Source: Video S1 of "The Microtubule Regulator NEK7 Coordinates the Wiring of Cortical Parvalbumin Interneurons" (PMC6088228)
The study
The authors ask what NEK7 does in mouse cortical interneurons as their axons develop. They lower Nek7 with a short hairpin RNA (shRNA) and compare with a control shRNA, in culture and in vivo.

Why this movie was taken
It is the control for the microtubule experiments. Primary cortical cultures from Nkx2-1Cre mouse embryos were transfected at 4 days in vitro with a Cre-dependent control shRNA plasmid (also carrying mCherry, to mark the cells) and EB3-YFP, and filmed at 7 days. The control shRNA targets sequences absent from the mouse. The movie shows one growth cone. Gray is EB3-YFP, which binds the plus ends of growing microtubules and appears as moving comets; the red line is the authors' track of a comet's path, not a fluorescent signal. Frames are confocal Z projections. The methods give 2 s intervals for 2 min, but this file has only about 13 frames, so its exact timing is uncertain. No scale bar or clock is known.

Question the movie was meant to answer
How do EB3-marked microtubule ends move in a control interneuron growth cone, in what direction and how fast?

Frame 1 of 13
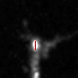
This is the tip of a cortical interneuron's axon, where the shaft opens into a growth cone. Microtubules form a bundle in the shaft, and in axons generally most have their plus ends pointing toward the tip. Those ends alternate between growth and shrinkage. EB3 recognises the newly added, GTP-like tubulin lattice at a growing end and falls off as that lattice matures, so EB3-YFP marks growth as a short comet and goes dark at ends that pause or shrink. Growing ends that enter the growth cone can explore its periphery, where capture by actin and the cortex helps steer and extend the axon. Because the control shRNA has no mouse target, this cell gives the baseline of comet speed and direction against which Nek7 loss is judged.

At this moment at least one microtubule is probably growing at the base of the growth cone: an intense EB3 accumulation, elongated along the shaft and carrying the authors' track, sits where the shaft meets the fainter, spread processes. A second accumulation farther back in the shaft may be another growing end following it. The dim signal between them and in the side processes is probably mostly unbound EB3-YFP filling thin cytoplasm. One frame cannot yet give direction or speed.

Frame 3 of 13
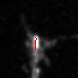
The microtubule end at the base of the growth cone is growing toward the axon tip. The leading edge of its EB3 signal advances by less than half the signal's length, nearly all of it in the first step, and the authors' track lengthens the same way. The rear edge stays where it was, so the signal stretches by about a third rather than moving as one comet. Several closely bundled ends, too bright to separate, are probably present, one growing ahead while others stay; slow maturation of lattice behind a single end could look similar.

The following EB3 accumulation in the shaft also moves tipward and dims by about a third in the first step, then nearly stops without dimming further. It may be an end that is losing EB3 sites as it slows, though a focus change could dim it too. This supports the earlier reading of a second growing end and fits plus-end-out polarity. Sliding of the whole bundle could contribute, but neighbouring structures do not share the shift, which argues against drift.

The growth cone is remodelling too: a thin forward process lengthens without a distinct comet inside, so actin probably drives it, while the long lateral process fades along part of its length.

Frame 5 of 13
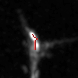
The growing microtubule end is now turning out of the shaft axis into the base of the forward process. Its EB3 comet swings to that process's angle and advances by similar amounts in both steps, with the authors' track bending to match. Elsewhere, filopodial actin bundles and the narrow process walls guide microtubules this way; here actin is unlabelled, so that is a guess. The process was already extending before the comet entered, so the microtubule is probably following it, perhaps to stabilise it.

The rear EB3 signal stays at the growth cone base and partly separates from the leading comet. This favours several bundled ends over one comet with slowly maturing lattice, although the track covers the junction. The rear end is probably slow or paused.

The shaft accumulation dims further without advancing, consistent with growth stopping. The lateral process is continuous again, so its earlier fading was not lasting withdrawal. The lower side process swings forward and dims, showing continued remodelling of the growth cone.

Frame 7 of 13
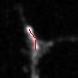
The leading microtubule end keeps growing, now straight along the base of the forward process. Its EB3 comet advances in both steps, the second about a third shorter, so the turn has not stalled it. The comet dims, then brightens into a compact head with a fading tail, the shape expected when fresh lattice is added at the tip and older lattice behind loses EB3. The brief dimming could be a focus change.

The rear EB3 signal does not advance and appears smaller, strengthening the case that it is separate from the leading end. Paused ends usually lose EB3 within seconds, so its persistence may reflect slow growth, new ends starting there, or EB3 bound along bundled lattice.

The forward process's faint tip extends again in the second step, so it keeps about the same long lead over the comet as before, still consistent with actin leading. A thin veil, probably a lamellipodium-like, actin-driven sheet, fills the gap between the lateral and lower side processes in the second step, without a clear comet entering it.

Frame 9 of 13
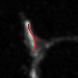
The leading microtubule end keeps growing into the forward process, with a short advance and then a longer one. Its host process swings sideways in the second step, so some of that jump may be transport of the microtubule rather than polymerisation. The EB3 comet also dims by about a fifth in that step. It may be carrying less EB3 at its tip, though a focus change remains possible. The faint tip of the process draws back sharply in the first step, while the comet barely advances, and then nearly holds its position as the comet closes on it; this weakens my earlier view that the process keeps extending ahead of the microtubule. Withdrawal and loss of focus of a thin tip cannot be told apart.

The compact rear EB3 signal disappears first, consistent with growth stopping there. Dimmer, elongated signal then lies from the base up toward the comet, perhaps bundled ends or lattice.

A new EB3 accumulation brightens in the shaft and moves tipward, probably another growing plus end, adding support for plus-end-out polarity.

The growth cone narrows as the veil thins and the shaft bends beneath it, probably through actin-driven remodelling, while the lateral process persists.

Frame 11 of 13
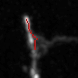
The leading microtubule end has grown to, or nearly to, the tip of the forward process. Its EB3 comet brightens modestly during a short advance, then returns to about its earlier brightness during a longer one, so the earlier dimming was not the start of a lasting pause. The process tip reaches no farther forward in either step, so the faint stretch ahead is used up by the comet's own advance rather than by withdrawal; contact with the cortex there is possible but unresolved.

The elongated EB3 signal behind resolves into a separate accumulation at the process base, which moves slightly tipward and brightens in the second step. It is probably another end growing along the same path, although its brightest part lies at the rear, unlike a simple comet, so overlapping ends are possible.

In the shaft, the newer accumulation stops and dims while a brighter one appears behind it, suggesting that growing ends keep arriving. The veil breaks into faint arcs and the shaft straightens, so remodelling continues.

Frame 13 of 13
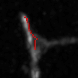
The leading microtubule end slows at the tip of the forward process. Its EB3 comet keeps its brightness with almost no advance in the first step, then dims by about a fifth; its shift in that step is almost all sideways, with the swinging process, rather than forward. EB3 sites are probably being lost as growth slows near the cortex, though a focus change could also dim it. In sensory-neuron growth cones, comets also slow within about 2 µm of the front, perhaps because actin flows rearward there (PMC6056669). A very short stretch of faint cytoplasm reappears ahead of the comet, so the end is close to the process tip but perhaps not at it.

The following EB3 accumulation edges tipward, then stalls and dims. In the shaft, the bright newcomer moves alongside the older accumulation before both stop and fade, suggesting separate ends in parallel microtubules. Weak patches in the lateral process, one shifting outward, may mark growth there or just uneven cytoplasm.

Overall, the tracked end grew tipward at uneven speed without reversing, as expected for plus-end-out microtubules; without scale or timing, its speed remains undetermined.

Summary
In an axon, microtubules grow by adding tubulin at their plus ends. EB3 binds the fresh lattice there and leaves as it matures, so each comet marks an end that is growing now. Times are frame numbers, because the interval is uncertain. In frames 1–3, the front of an EB3 accumulation at the growth cone base advanced tipward while its rear stayed in place. By frame 5 the leading end had turned into the forward process, leaving a rear signal behind. It grew on through frame 7 and reached near the process tip by frame 11. On the way, the faint process tip drew back abruptly between frames 7 and 8, then reached no farther as the comet caught up, and the process swung sideways. By frame 13 the comet had slowed and dimmed modestly, with a little faint cytoplasm still ahead of it. A second accumulation followed into the same process, and others came up the shaft, then stopped and faded. Meanwhile a veil formed beside the shaft, thinned and broke into arcs, probably through actin remodelling, while the lateral process persisted.

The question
Partly answered. Direction is clear for the tracked end: it moved toward the process tip without reversing (frames 1, 5, 7, 11, 13). Shaft accumulations also moved tipward when they moved. Both fit plus-end-out polarity, although a few comets in one growth cone cannot exclude rare opposite ends; in sensory-neuron growth cones about 85% of comets run forward (PMC6056669). Relative speed is only approximate: average advance per frame was similar across frames 1–5, 5–7 and 7–11, with short and long steps within that, then clearly slower in frames 11–13, when most of the motion was sideways. Process swinging adds some motion that is not polymerisation. Absolute speed cannot be given without scale and timing, and the movie alone shows no effect of Nek7.

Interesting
1. Two EB3 accumulations used the forward process (frames 5–13), while the lateral process showed only weak patches. The first microtubule, or local actin, may guide followers. Low to moderate confidence, since so few comets were seen. Test: image labelled tubulin and actin with EB3, and count entries per process.

2. The forward process's faint tip reached far ahead at frame 7, drew back by frame 8 while the comet barely advanced, then held nearly level in its forward reach as the comet closed on it by frame 11. Microtubule entry therefore did not bring lasting extension, and may instead accompany consolidation. Low confidence, because focus could hide a thin tip. Test: film a membrane marker with EB3 in fast Z stacks, with and without low-dose nocodazole.

3. A bright EB3 signal stayed at the growth cone base after the leading end moved on: its rear edge did not advance through frames 1–7, and it was lost by frame 8. It could be slow ends, repeated new growth or EB3 on bundled lattice. Moderate confidence that it is separate; low on cause. Test: faster super-resolution imaging of EB3 and tubulin, with photobleaching to measure EB3 turnover.

